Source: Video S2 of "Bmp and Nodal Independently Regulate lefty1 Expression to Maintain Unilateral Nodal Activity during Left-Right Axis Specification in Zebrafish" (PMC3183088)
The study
The authors study linkspoot (lin), a zebrafish mutant found in a forward genetic screen for embryos with altered left-right placement of organs. The line carries a missense mutation in bmpr1aa, which encodes a Bmp type I receptor. They use mutants and other manipulations of Bmp and Nodal signalling to test how these pathways act in left-right patterning.

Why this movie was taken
Kupffer's vesicle (KV) is the ciliated left-right organ at the posterior end of the embryo, where rotating cilia create a directional fluid flow. Faults in it can misplace organs, so the KV was filmed at high speed in a living zygotic lin-/- embryo at 8 somites. Companion movies show a wild-type and a maternal-zygotic lin-/- embryo. This is a single greyscale transmitted-light view with no fluorescent marker. The file has 250 frames; frame rate, scale and orientation are not given in the caption or printed on the frames.

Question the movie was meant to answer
Do cilia move in the KV of a zygotic lin mutant, and how does their motion compare with wild type?

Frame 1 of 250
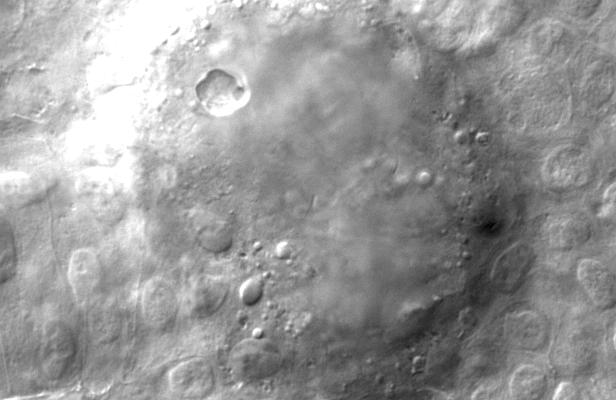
Kupffer's vesicle is a fluid-filled sac lined by a single epithelial layer, and in this zygotic *lin* mutant it has formed and opened a lumen by 8 somites. The lumen is the smooth, nearly featureless area mid-field, bordered by small refractile granules and droplets. Around it lie the surrounding tail cells, many with a clear nuclear outline; refractive-index differences provide the contrast.

In wild-type embryos, each lining cell typically extends one motile cilium into the lumen. Dynein motors slide the axonemal microtubules to make it rotate, and cilia that are tilted and more densely packed anteriorly together drive a net circular flow. That flow biases Nodal signalling to the left lateral plate mesoderm, which later guides organ placement. The mutation affects Bmpr1aa, a Bmp receptor, so misplaced organs could arise from failed cilia or from faulty signalling downstream of flow. Filming the cilia directly tests the first possibility, although residual maternal *bmpr1aa* product may support early development here.

Faint streaks near the lumen wall could be cilia, but a single frame cannot show whether they beat. The sharply outlined round body at the lumen margin is probably a cell fragment or vesicle; if it is free in the fluid, its movement could report flow.

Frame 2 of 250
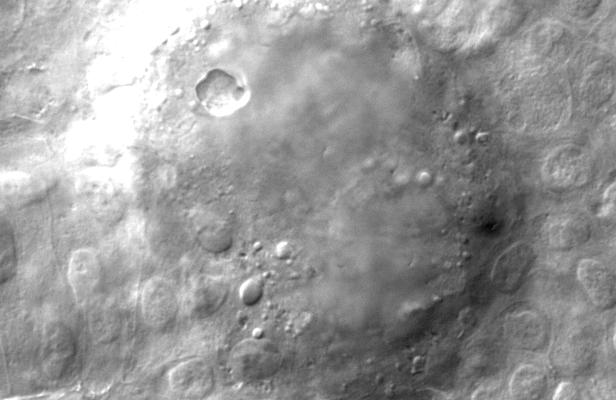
The cilia in this mutant vesicle appear to be moving. Two thin, short lines over the lumen in frame 1, one in mid-lumen and one beside the refractile droplets at its margin, have gone or shrunk to a small dark spot one frame later, while fine marks now show at other places in the lumen. The neighbouring droplets, nuclei and lumen wall stay put, so tissue drift or refocusing cannot explain the change. A rotating cilium would do this: it shows as a line when its shaft sweeps through the focal plane and shrinks or disappears when it tilts out of it. Dynein-driven sliding is probably powering that motion, but drifting debris could also look like this, and one frame step cannot show repeated rotation, direction or beat rate.

The large round body at the lumen margin has not moved, so it is either attached to the wall or too slow to report flow over this step.

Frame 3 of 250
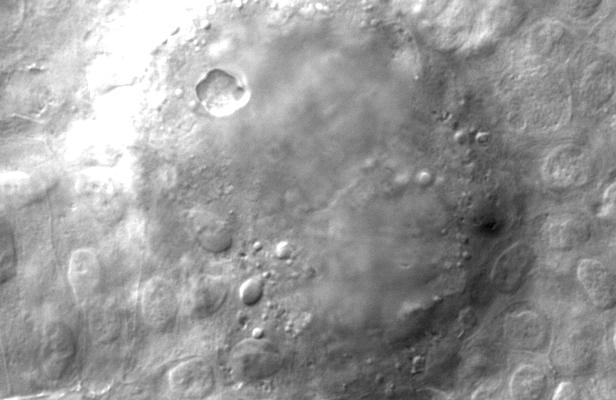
The lining cells' cilia are probably still sweeping through the fluid. The two small marks seen over the lumen a frame ago, one in its middle and one nearer the refractile droplets, have vanished. On the side of the lumen away from the droplet cluster, a short line that stood steep in frame 2 now lies almost flat about the same lower end, the first sign of a single shaft turning about a fixed base. A thin line has also sharpened at the inner end of a faint diagonal ridge, which was already present and is probably a cell border or fold in the vesicle's wall; this line could be a cilium swinging into focus beside it.

This second rapid turnover, with droplets and nuclei still fixed, strengthens the case for motile axonemes over drifting debris, which would more likely shift as recognisable particles. I cannot yet see one shaft return to the same place, so full rotation remains an inference. Cilia in wild-type vesicles beat at about 34 cycles per second (PMC5383854), so a cilium could cover much of its cycle between frames. The large round body is still fixed and gives no reading of flow.

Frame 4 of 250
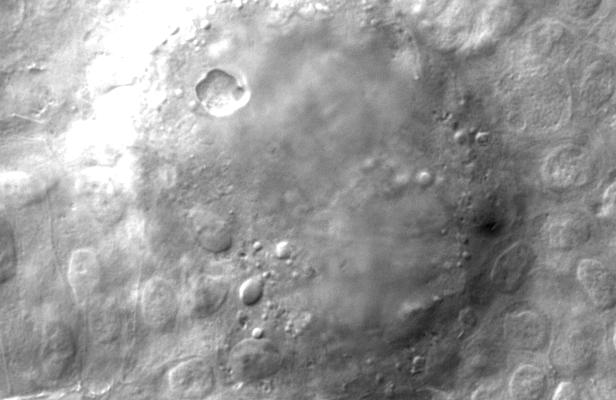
The cilia now show the first hint of repeated beating. Two small dark marks have appeared over the lumen, one near its middle and one beside the refractile droplets, the same regions where marks were noted in frame 2 before vanishing in frame 3. A shaft anchored to its lining cell would do this, passing through the focal plane, leaving it and coming back, whereas drifting debris would be unlikely to return. I cannot be sure the same cilia are involved, and with an unknown frame rate, this on-off-on pattern does not give a beat frequency.

The short line seen elsewhere in the lumen in frame 3 has gone, and the thin line at the inner end of the diagonal ridge has blurred while the ridge itself remains, which fits a cilium swinging out of focus there. Motile axonemes therefore probably form in this zygotic mutant, perhaps helped by maternal Bmpr1aa. The large round body and droplets remain fixed, so net flow is still untested.

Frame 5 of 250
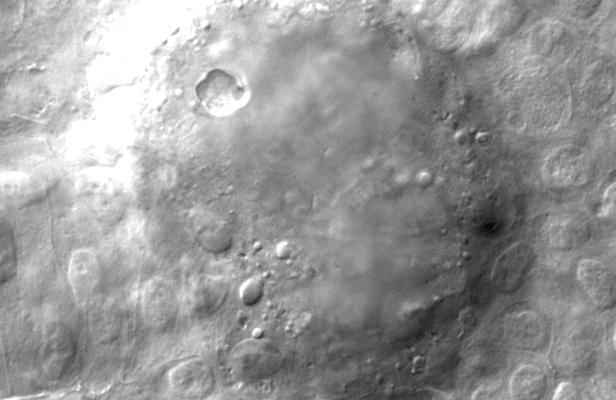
A cilium has probably completed a cycle: the thin, straight line now standing over the lumen, between the droplet cluster and the diagonal ridge, has the same place and orientation as the mid-lumen line in frame 1. Between the two, a line lay along the ridge's inner end in frame 3, so one anchored shaft may be alternating between these positions and returning after about four frames. Its slender form and exact return fit an axonemal shaft far better than a granule or drifting debris.

Other marks keep different time. A small pale mark in mid-lumen is back after three frames, having shown in frame 2 and not in frames 3 or 4, and the dark mark nearer the droplets has shrunk to a faint dot. Neighbouring cilia therefore seem to be at different points in their cycles, as expected if each lining cell's dynein motors drive its own shaft without tight synchrony. The pale mark is probably a foreshortened cilium, because it returns to one spot.

The droplets and large round body stay fixed, so the motion is local to the lumen. It supports motility in this zygotic mutant, but not yet a true beat rate, direction or wild-type-like flow.

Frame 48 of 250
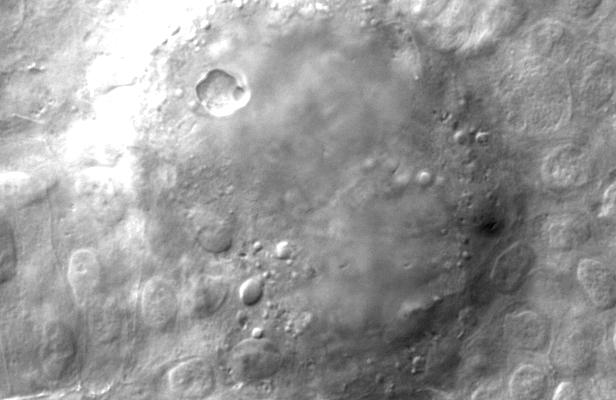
The cilia keep beating from fixed bases: over the 40 or so frames since frame 5, the shaft beside the diagonal ridge has gone on returning to its two positions. It lay along the ridge's inner end four frames before the current one, stood upright two frames later, and is now faint along the ridge again, the same order seen from frame 3 to frame 5. The two positions meet at one corner, probably the shaft's base, which supports one cilium at different phases. Drifting debris would hardly repeat a site and orientation.

The small pale mark in mid-lumen from frame 5 also keeps fading and reappearing in one place, about every three frames, which favours a cilium over a suspended particle. A shaft beside the droplets returns about every 3.7 frames. These intervals differ, so the lining cells probably drive their cilia independently.

Motile axonemes with working dynein have therefore probably formed here despite mutant *bmpr1aa*, perhaps with maternal help. The lumen wall holds still, and the large round body keeps its place and outline. True beat rate, rotational direction and net flow remain unmeasured, so equivalence to wild type is untested.

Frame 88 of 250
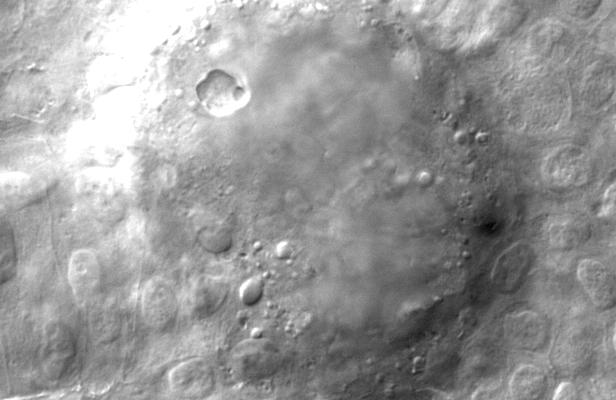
The lining cells' cilia keep beating from the same anchor points, with no sign of slowing or stopping over 40 more frames. Just before the current frame, the shaft by the diagonal ridge stands upright, drops out of focus, then lies sharply along the ridge's inner end two frames after it was upright; now it is faint and low near its base. Earlier it went from ridge to upright, also in two frames, so together these fit a cycle of roughly four frames, although sparse sampling could hide a faster beat. The shaft leaves focus after the upright position but shortens near its base after the ridge position. A flat, back-and-forth stroke would retrace one path, so the different outward and return paths favour rotation.

Marks also recur in mid-lumen and beside the droplets, at the sites seen in frame 48, so several cilia probably sustain dynein-driven motion in this zygotic mutant. The lumen wall is unchanged, and the large round body keeps its place and outline while a dark pit in its edge has grown slightly; that body is probably attached, so it cannot report flow. Without the frame rate or the wild-type movie, beat frequency cannot be compared.

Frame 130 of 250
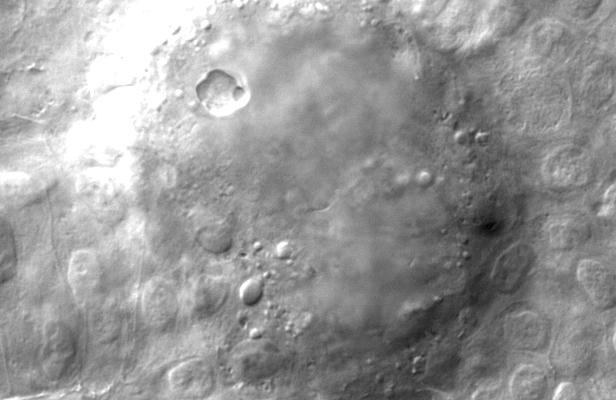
The cilia are still beating with no sign of tiring. The shaft by the diagonal ridge lies along the ridge's inner end four frames before the current one, shows as a short upright mark near its base a frame later, is nearly out of focus for the next two, and now lies sharply along the ridge again. This single run supports the roughly four-frame cycle I had pieced together from separate passages, although a faster beat could still be aliased. The shaft does not retrace its path on the way back, which fits a tilted shaft rotating partly out of the focal plane.

A streak beside the droplets and brief marks elsewhere in the lumen suggest other cilia are also beating. Sustained axonemal motility therefore probably does not require normal zygotic Bmpr1aa by this stage, but the frames cannot show whether flow is normal or matches wild type.

The vesicle's wall and most droplets match those 42 frames earlier, but one droplet at the outer end of the cluster, lying against a large rounded cell, has begun to slide along that cell's edge while its neighbours stay put. It lies in the margin and not in the open lumen, so ciliary flow is an unlikely cause; slow cell movement may be carrying it. The round body's dark pit has also deepened a little.

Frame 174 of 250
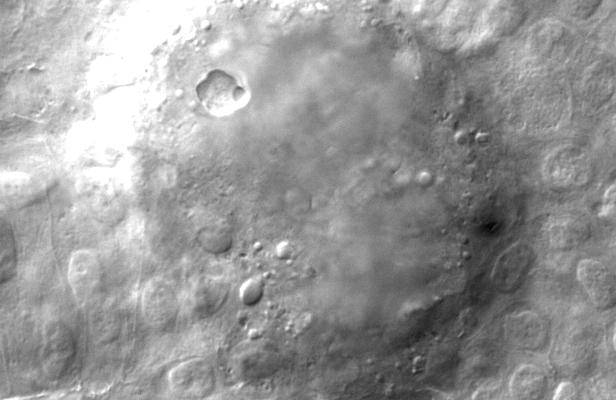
The cilia are still beating after another 44 frames, so motility is a steady state of this lining, not a brief burst. The shaft by the diagonal ridge stands upright four frames before the current one, leaves focus, shows only faintly along the ridge two frames later, then shortens low beside its base and is now upright once more.

This is another uninterrupted pass through the roughly four-frame cycle. The shaft goes out of focus after the upright position but passes low over its base on the way back up, so it does not retrace its path. That is expected of a tilted shaft tracing a cone and not of a flat stroke. The cycle lasts slightly more than four frames, which explains why the poses caught shift a little between passages. Faint marks flickering elsewhere in the lumen fit other beating cilia.

Dynein-driven motion from a fixed base therefore seems durable in this zygotic mutant, perhaps supported by maternal Bmpr1aa. True beat rate, the sense of rotation and net flow remain unmeasured.

The vesicle's wall has not moved, but the droplet against the rounded cell has slid further along that cell's edge, about a third of its own width in all, and the dark pit in the attached round body has enlarged. Slow cell or surface remodelling at the margin probably accounts for both, although a small local focus change could add to it.

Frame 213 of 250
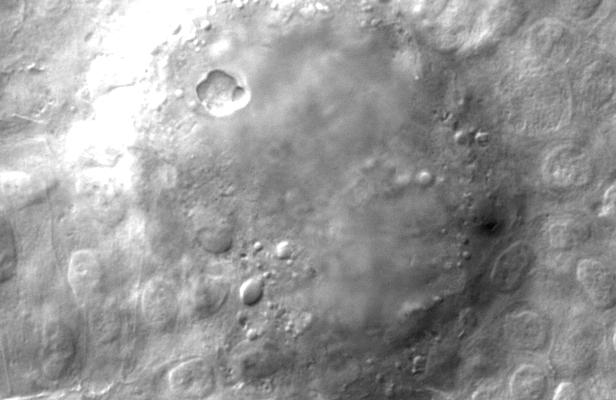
The lining cells' cilia are still beating after another 39 frames. The shaft by the diagonal ridge lies sharply along the ridge's inner end three frames before the current one, shrinks to a faint mark beside its base, shows as a faint upright edge one frame before it, and is out of focus again now. That repeats the order of the roughly four-frame cycle, though a faster beat could still be aliased.

A rounded pale body beside this shaft keeps steady brightness, so it is not a cilium; it may be the bulging apical surface of a lining cell. The pale mark in mid-lumen is a separate structure and still flashes about every three frames from one spot, as a cilium would. Brief marks beside the droplets and elsewhere in the lumen suggest other beating cilia. Gross immotility is therefore an unlikely cause of any left-right defects here, but weakened or misdirected flow remains possible.

The vesicle's wall holds its shape and the round body stays anchored, while the droplet against the rounded cell continues its slow slide and the round body's dark pit remains enlarged.

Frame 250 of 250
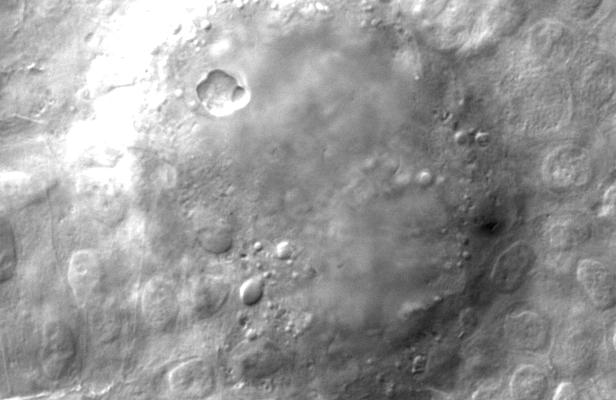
The cilia beat through to the last frame. The shaft by the diagonal ridge lies sharply along the ridge's inner end three frames before the current one, shrinks to a small mark near its base, stands upright a frame later and is now out of focus, so one axoneme has kept the same order of positions throughout the movie, at about 4.3 frames per cycle.

Other cilia do not share its timing: the pale mark in mid-lumen returns about every three frames, a shaft beside the droplets about every 3.7, and a long shaft nearer the opposite margin about every five. Each cilium holds its own interval from start to finish, so each lining cell's dynein motors probably set its own rate, although aliasing leaves the true frequencies open.

Cilia in this zygotic mutant are therefore motile. If its organs are misplaced, weak flow or faulty Bmp signalling outside the cilia is likelier than paralysis; comparison with wild type needs the companion movie.

The vesicle's wall is unchanged, but its margin is not wholly static: the droplet against the rounded cell has now slid about half its own width, and the dark pit in the anchored round body is clearly larger than at the start.

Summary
Kupffer's vesicle in this zygotic *lin* mutant has formed an epithelial sac with an open lumen by 8 somites. In wild type, its lining cells use dynein-driven cilia to move fluid and bias Nodal signalling to the left. Here about twenty sites over the lumen and its margin show clear rhythmic shaft movement from the first frame to the last. The clearest shaft, beside a diagonal ridge, runs from lying along the ridge, to short beside its base, to upright, to out of focus, and back about every 4.3 frames. It is already upright in frame 1 and again in frame 5. Other cilia repeat about every 2.7 to 5 frames, most near 3.4, and those followed keep their intervals throughout. No lasting stop is visible.

The margin is less static than the cilia's fixed bases suggest. One droplet lying against a rounded cell slides about half its own width, mainly after frame 75, while its neighbours stay put. The anchored round body is lobed from the start, and a dark pit in its edge enlarges by roughly 70%. Without a frame rate or scale, seconds and micrometres are unknown.

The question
Cilia do move in this zygotic mutant, and the movement is probably rotation: shafts sweep around fixed bases without retracing their path. Most sites with a readable path turn in the same apparent sense, but aliasing and unknown orientation prevent naming the true direction. General paralysis is excluded. Some immotile cilia would go unnoticed; about 17% are immotile in wild type at 8 somites (PMC5608511).

This movie alone cannot make the wild-type comparison, but the companions help. The wild-type vesicle shows the same kind of motion, with intervals of about 2.4 to 3.5 frames at its clear sites and a median near 2.8. The maternal-zygotic vesicle also has beating cilia, at about 2.4 to 3.5 frames with a median near 3.0. The ranges overlap, so motility looks broadly similar. The zygotic median is somewhat longer, but one embryo per genotype, unknown frame rates and possible aliasing make that an unreliable sign of slower beating. Because cilia also beat in the maternal-zygotic embryo, normal maternal Bmpr1aa is not needed for motility, although the missense receptor could retain some activity. No freely drifting particle was found in the lumen, so net flow is untested here. Organ misplacement in this line would therefore more likely come from weak or misdirected flow, or from Bmp signalling outside ciliary motility.

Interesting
First, neighbouring cilia repeat at different, stable intervals, so lining cells probably set their own beat rates. I am confident that the intervals differ, but not of the true frequencies. Faster imaging of Arl13b-labelled cilia, with frequency measured per cell, would settle them.

Second, the lobed round body stays anchored at the margin while its dark pit grows. It could be a dying or extruded cell fragment, or a cell bulge. I am fairly confident that the change is real, because nearby structures keep their focus, but unsure of its identity. Membrane and cell-death labels with repeated focal stacks would help.

Third, one refractile droplet moves alone along a rounded cell in the vesicle's margin. It could be lipid, yolk-derived material or a vesicle carried by slow cell movement; it is not in open fluid, so it does not report ciliary flow. Confidence in the movement is high and in its cause low. Lipid and membrane markers, compared with wild type, would separate these.

